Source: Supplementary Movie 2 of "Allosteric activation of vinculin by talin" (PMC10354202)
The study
The authors combine simulations, single-molecule force measurements, actin assays and cell imaging to study how vinculin, a focal adhesion protein, interacts with talin and actin. In closed vinculin the tail packs against the head and its actin-binding sites are partly or fully hidden. They designed mutants carrying four (4M: K944A, R945A, D1013A, E1015A) or five (5M: also E986A) substitutions intended to alter the head-tail contact.

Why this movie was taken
It compares the vinculin variants on actin without the talin fragment VBS1. This is a purified-protein assay, with no cells. Rabbit muscle actin (0.6 µM, 20% labelled with Alexa-647, shown in cyan) polymerises in a passivated flow chamber with 500 nM full-length human vinculin, which is not itself labelled. Panels, left to right: wild type (WT), V4M, V5M. TIRF microscopy; imaging began about 2 min after injection. The clock runs from 00:00 to 12:20, apparently min:s, about 5 s per frame (the methods state 15 s). The scale bar length is not stated for this movie.

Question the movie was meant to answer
How do actin filaments grow and arrange themselves over time with each vinculin variant when VBS1 is absent?

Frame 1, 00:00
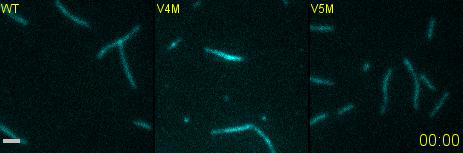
Purified actin is polymerising here alongside unlabelled vinculin, so the labelled filaments must report what vinculin does. Actin monomers nucleate slowly, then add mainly at the fast-growing barbed end. In other work, the exposed vinculin tail binds the sides of filaments and pairs with another tail, crosslinking neighbours into bundles. In closed vinculin the head hides much of that surface, and talin's VBS1 helps release it. With VBS1 left out, the test is whether the 4M or 5M substitutions weaken the head-tail contact enough for vinculin to bundle actin unaided, with WT as the autoinhibited reference.

About two minutes after injection, all three reactions are past first nucleation but still sparse: short, separate filaments lie among dark background, and a few dots are probably very short filaments or oligomers. The WT filaments that meet in a Y, and those touching in V5M, could be chance contacts, crosslinks or shared surface attachments; a true branch is less expected, since no branching factor such as Arp2/3 is listed. In V4M, one filament is distinctly brighter along part of its length, which suggests two filaments lying side by side and could be early bundling. Chance overlap, or a segment lying closer to the surface in the TIRF field, would look similar, so one frame cannot separate the variants.

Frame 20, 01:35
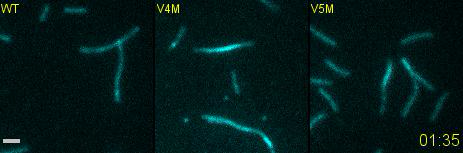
Filaments in all three reactions are lengthening as monomers add, and in both mutants some are also pairing side by side, as crosslinking by vinculin tails would produce. In V4M, the bright segment keeps its identity while its filament bends and turns, and around 00:50 one end splays into two strands. That supports two filaments in parallel over a chance crossing or a segment nearer the surface. The lower V4M filament also brightens along part of its length, probably as another joins it. In V5M, one filament gains a brighter half by 00:15, and the neighbouring pair, briefly apart, rejoins and brightens along a shared stretch, suggesting zippering.

The WT arms grow but stay uniformly dim, as single filaments would. Only two of the three lengthen and swing; the third, short arm keeps its length and direction, so it is probably stuck to the surface along its length. The Y survives the swinging, so a crosslink, a shared surface attachment or a rare branch fits better than chance overlap. Short filaments that come and go are probably drifting through the TIRF layer, so their numbers do not measure nucleation.

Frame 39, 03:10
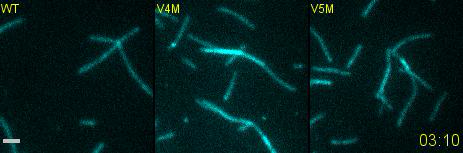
Vinculin V4M is now holding filaments in parallel bundles while their uncrosslinked ends keep moving. In the upper V4M bundle the bright core persists as single-strand tails splay from it. A separate filament lies just beyond its right side at 02:30, and by 02:40 that side is abruptly longer, so the filament has docked there rather than grown. By 02:55 a long and a short strand leave the core separately. The lower bundle's free end opens and closes repeatedly while the rest stays joined, suggesting that crosslinks there are sparse or short-lived.

V5M filaments are linking into a small network: the left one frays at its lower end, its upper end meets a growing neighbour by about 02:55, and the adjacent pair brightens along a short overlap.

WT arms lengthen but remain dim, pivoting around the same junction while the short arm stays still. The fourth arm at 03:10 is probably a drifting filament: a short one lies free nearby at 02:55, crosses an arm at 03:00 and only then overlies the node. It says little about whether the node is sticky.

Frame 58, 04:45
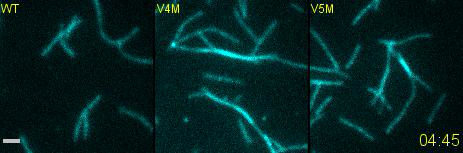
Vinculin V4M is now gathering filaments into a connected network, with contacts that still form and break. The lower bundle stays unzipped into two long strands until 03:40, closes by 03:55, splays again by 04:15, then lies nearly fully joined at 04:30, so its crosslinks are probably individually weak but re-form readily. The upper bundle's bright core persists and extends; it links to the bright spot at its left, where other filaments converge. A single filament hangs steeply from that core from about 03:45 to 04:25, swinging without detaching, and is free by 04:30. A steep contact can therefore hold for tens of seconds without zipping closed.

V5M's network barely moves, which suggests surface anchoring as well as crosslinking; a lone filament beside it is just as still. Its paired segment brightens and the left filament's frayed end spreads into several strands.

The short filament that overlay WT's node is free by 03:15, while the fixed pivot and short arm still suggest surface attachment. New WT filaments cross and fork at 04:45. The study's separate actin-alone movie shows similar crossings and brief side-by-side contacts, so these need not involve vinculin.

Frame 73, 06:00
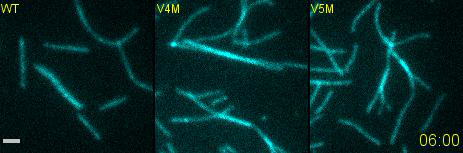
Crosslinking by V4M now zips splayed filaments into a longer bundle and lets them open again. Strands between the bright anchor spot and the upper core close at 05:15, so the core runs to the spot; they reopen by 05:25 and close again at 06:00, each closure taking about one 5 s frame. Such speed fits zippering, which talin-activated vinculin drives at tens of micrometres per minute in other work (PMC7682986), though free strands swinging together would help. Its far end forks and closes in the same way. The lower bundle opens at 05:15, closes by 05:25, then reopens with its fork moving inward as short filaments gather on the opened arms, so bundling remains reversible.

The V5M network stays in place but recruits filaments. A long one reaches the upper node by 05:25 and by 06:00 appears continuous with the bright pair, which brightens further toward the node, while the frayed end draws its strands closer to parallel.

WT filaments mostly make brief contacts: T and Y arrangements change within seconds. At 06:00 a straighter, thicker and brighter filament appears where two had met at 05:50, suggesting side-by-side alignment. One frame cannot separate crosslinking from chance overlap, and actin alone also aligns briefly in the study's control movie. The three-armed WT junction remains fixed.

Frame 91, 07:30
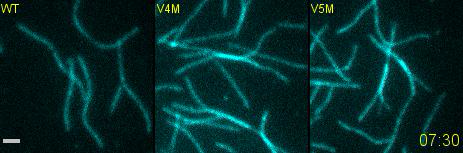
Vinculin V4M keeps collecting filaments, but its bundles remodel as fast as they grow. The upper core, nearly continuous to its anchor spot at 06:00, reopens there by 06:20, closes at 06:35, and from 06:40 stays open while its far end splays. That leaves a shorter bright core with several strands at both ends, and another filament touches its side from about 07:05. The zipping is therefore reversible within seconds, yet the core itself never opens. Several strands now converge on the lower bundle at shallow angles, a geometry that probably favours crosslinking.

V5M's network stays put and extends by growth: one strand of the frayed end lengthens, and a lower filament elongates until its tip meets the long strand by 07:30, joining another piece to the network.

WT filaments lengthen but still swap partners within 15 seconds. The thick filament at 06:00 resolves by 06:05 into two that merely cross, and they stay crossed until about 06:25. Passing overlap or a short-lived crosslink fits better than stable pairing. The three-armed junction persists, and a new fork on its lower arm is too recent to interpret.

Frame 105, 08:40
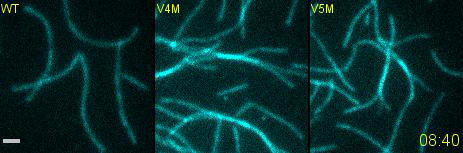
Vinculin V4M is now building a second thick arm beside the upper core. Thin strands reach in toward it from 08:00; over the next 40 s that arm becomes roughly two to three times as bright while strands align, and by 08:40 it meets the core through a tangle of splayed filaments. Its stepwise thickening suggests filaments joining one after another rather than a finished bundle swinging in. The upper core briefly reconnects to its anchor spot around 08:15, then loosens again. The lower bundle parts at its bend at 07:30-07:35, 07:45-07:50 and 08:05, where a strand swings away and leaves a gap, and rejoins between; from 08:10 it holds as a longer, smoothly curved bundle that collects strands along its length.

V5M's central bundles stay fixed while their surroundings move. By 08:30 a curved filament bridges the left-hand group and the upper node, and by 08:40 the lengthened frayed strand also meets that group, closing the network on its lower side.

WT's lower-arm fork comes from a short filament that leaves by 07:45 and then touches the arm on and off from 08:00 to 08:40. Two other WT filaments lie side by side around 08:05, then open into a crossing that is still there at 08:40. The three-armed junction endures. The sharp kink at 08:40 is probably two filaments meeting, since actin is too stiff to bend so tightly.

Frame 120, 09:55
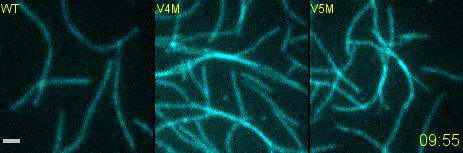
Vinculin V4M is consolidating its joined bundles and tying them to neighbours. The tangle where the new arm met the upper core resolves by 08:55 into a clean fork feeding one smooth, bright core that lasts to 09:55, as expected if tail crosslinks release misaligned strands and re-form along parallel ones. Its far end still splays. A single filament swings from that fork, its base apparently attached from 08:45 until about 09:50, another steep contact that holds without zipping. By 09:55 several filaments span the gap to the lower bundle, whose own left end stays split.

V5M's core holds its place. The curved bridging filament persists. The upper-left filament touches its bend at 09:00, comes off at 09:10 and 09:25, and stays from 09:30, closing a loop with the node. The frayed strand remains joined to the left-hand group.

WT's kink proves to be two filaments: their ends overshoot at 08:50 and they are apart by 09:05. One lies along the junction's lower arm at 09:30, brightening it, and separates by 09:35, so parallel WT pairing remains brief. The crossing of two other WT filaments lasts through 09:55 while their arms swing, which could be a single weak crosslink or simple entanglement near the surface, since actin alone also keeps crossings for tens of seconds in the study's control movie. The three-armed junction survives.

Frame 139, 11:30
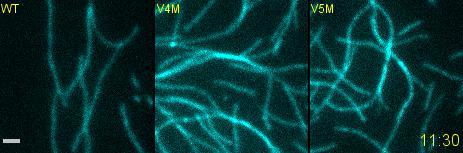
Vinculin V4M keeps rearranging its bundles by holding, pivoting and realigning filaments. One or two steep filaments stay pinned at the lower bundle's fork until about 10:40, lie down along its upper arm at 10:50-10:55, and steep filaments stand there again by 11:15, so that crosspoint keeps catching filaments that zip and unzip. At 11:25 the fork's upper arm is straight and thick, then bends away at 11:30. The upper bundle's left tail loosens into several strands around 10:40-11:15, then is compact and bright at 11:30, again a reversible splay, while its core stays joined.

V5M's node stays fixed as the two filaments above it meet farther up, enclosing a lens-shaped gap from 11:00. The bundle below straightens, and the upper-left filament now runs continuously into the left-hand group, tightening the network's connections.

The two WT filaments that had crossed remain in contact, but change how they touch: they pair along a short stretch at 10:25, meet at two points around an open gap at 10:40, cross freely by 11:15 and touch near one end at 11:30. They probably slide over each other without locking, as a sparse crosslink or mere entanglement would allow. The three-armed junction persists, even as its lower arm bends sharply.

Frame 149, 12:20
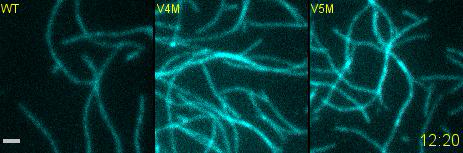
Vinculin V4M is still joining strands that are already nearly parallel while steep contacts turn over. The steep filament below the upper bundle's right fork lets go by 11:40, and by 12:10 that fork has closed into a longer bundle, with its strands only slightly apart at 12:20. A new filament ties the core to the lower bundle from 12:10, while the lower bundle's left end stays fanned.

V5M's node holds. The lens above it opens at 11:40 and re-forms by 12:10, so that contact is reversible too, and a filament from the right meets the lower bundle's bend from 11:50.

The long-crossed WT pair parts by 11:45. The junction's lower arm and a neighbour lie together as a brighter stem at 11:50-12:00, separate by 12:05 and merely cross at 12:20. The junction's node holds, but its short arm, steady until now, swings aside at 12:10-12:20, so its surface attachment has probably loosened.

Over the movie, both mutants bundle actin without VBS1 while WT filaments cross, sometimes for minutes, but lie parallel only briefly, consistent with a weakened head-tail contact exposing the tail in the mutants. The study's separate actin-alone movie also shows crossings and passing pairs without lasting bundles, so WT's contacts need no vinculin. Single fields cannot rank V4M against V5M.

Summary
Actin monomers add to filament ends while vinculin can hold filaments together, apparently through tail sites that the closed head hides. At 00:00 all three reactions contained mostly short, separate filaments, though V4M already had one brighter segment. By 01:35 both mutants were pairing filaments; V4M strands splaying from a bright core supported true bundling. V4M bundles then unzipped and rejoined repeatedly, often within 5 s (03:40-07:30), while the core stayed shut. A second arm thickened beside it from 08:00 to 08:40 and merged into a smooth core by 08:55, ending in a dense network at 12:20. V5M built a nearly stationary network around one node by 06:00, adding filaments and loops until the end. WT filaments grew long but stayed mostly dim. They lay parallel for seconds (06:00, 08:05, 11:55), though one pair stayed crossed or touching from about 08:10 to 11:40. One surface-held WT junction kept its node throughout. Weak, renewable crosslinks explain the mutants' mixture of lasting cores and reversible splaying.

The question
Mostly answered for arrangement. Without VBS1, WT leaves filaments mostly single, V4M gathers them into thick, remodelling bundles, and V5M links them into a fixed network with bright bundled arms. After 03:20, the share of filament area that stayed occupied for at least 90% of a minute was about 10% in WT, 40% in V4M and 77% in V5M, against 1% in the study's separate actin-alone movie, where filaments cross and align without lasting bundles. This fits a weakened head-tail contact exposing the tail, which the movie does not show directly. It agrees with other work in which vinculin without VBS1 left actin unchanged (PMC7682986). Stillness also reflects surface attachment: WT's value includes the fixed junction, and even a lone V5M filament hardly moves. Each variant has one field and vinculin is unlabelled, so the movie cannot rank V4M against V5M as crosslinkers or compare nucleation and elongation.

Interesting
First, the WT junction's short arm keeps its length and direction from 00:00 to about 11:55 while the other two arms lengthen. Their angle averages 77 degrees over the first three minutes, like a branch whose short arm is the mother's pointed end, but it later swings between about 40 and 135 degrees. That favours a flexible, surface-held crosslink over an Arp2/3 branch; confidence is low. Test with an Arp2/3 inhibitor and polarity marking.

Second, mutant bundles splay and rezip in seconds, yet single V4M filaments hang steeply from a bundle for 40 s to a minute without zipping. Steep contacts are therefore not simply unstable, and talin-activated vinculin can zip filaments meeting at more than 60 degrees (PMC7682986). Perhaps polarity, surface attachment or the number of exposed tails decides. Test by measuring contact angle against lifetime with polarity marked and vinculin labelled.

Third, a lone V5M filament keeps growing at one end, roughly doubling by 08:40, when its tip has passed behind the clock. The isolated tail can cap barbed ends (PMC11532549), so lasting capping did not occur on this filament if that end is barbed. Test with end-resolved growth rates in all three variants and actin alone.

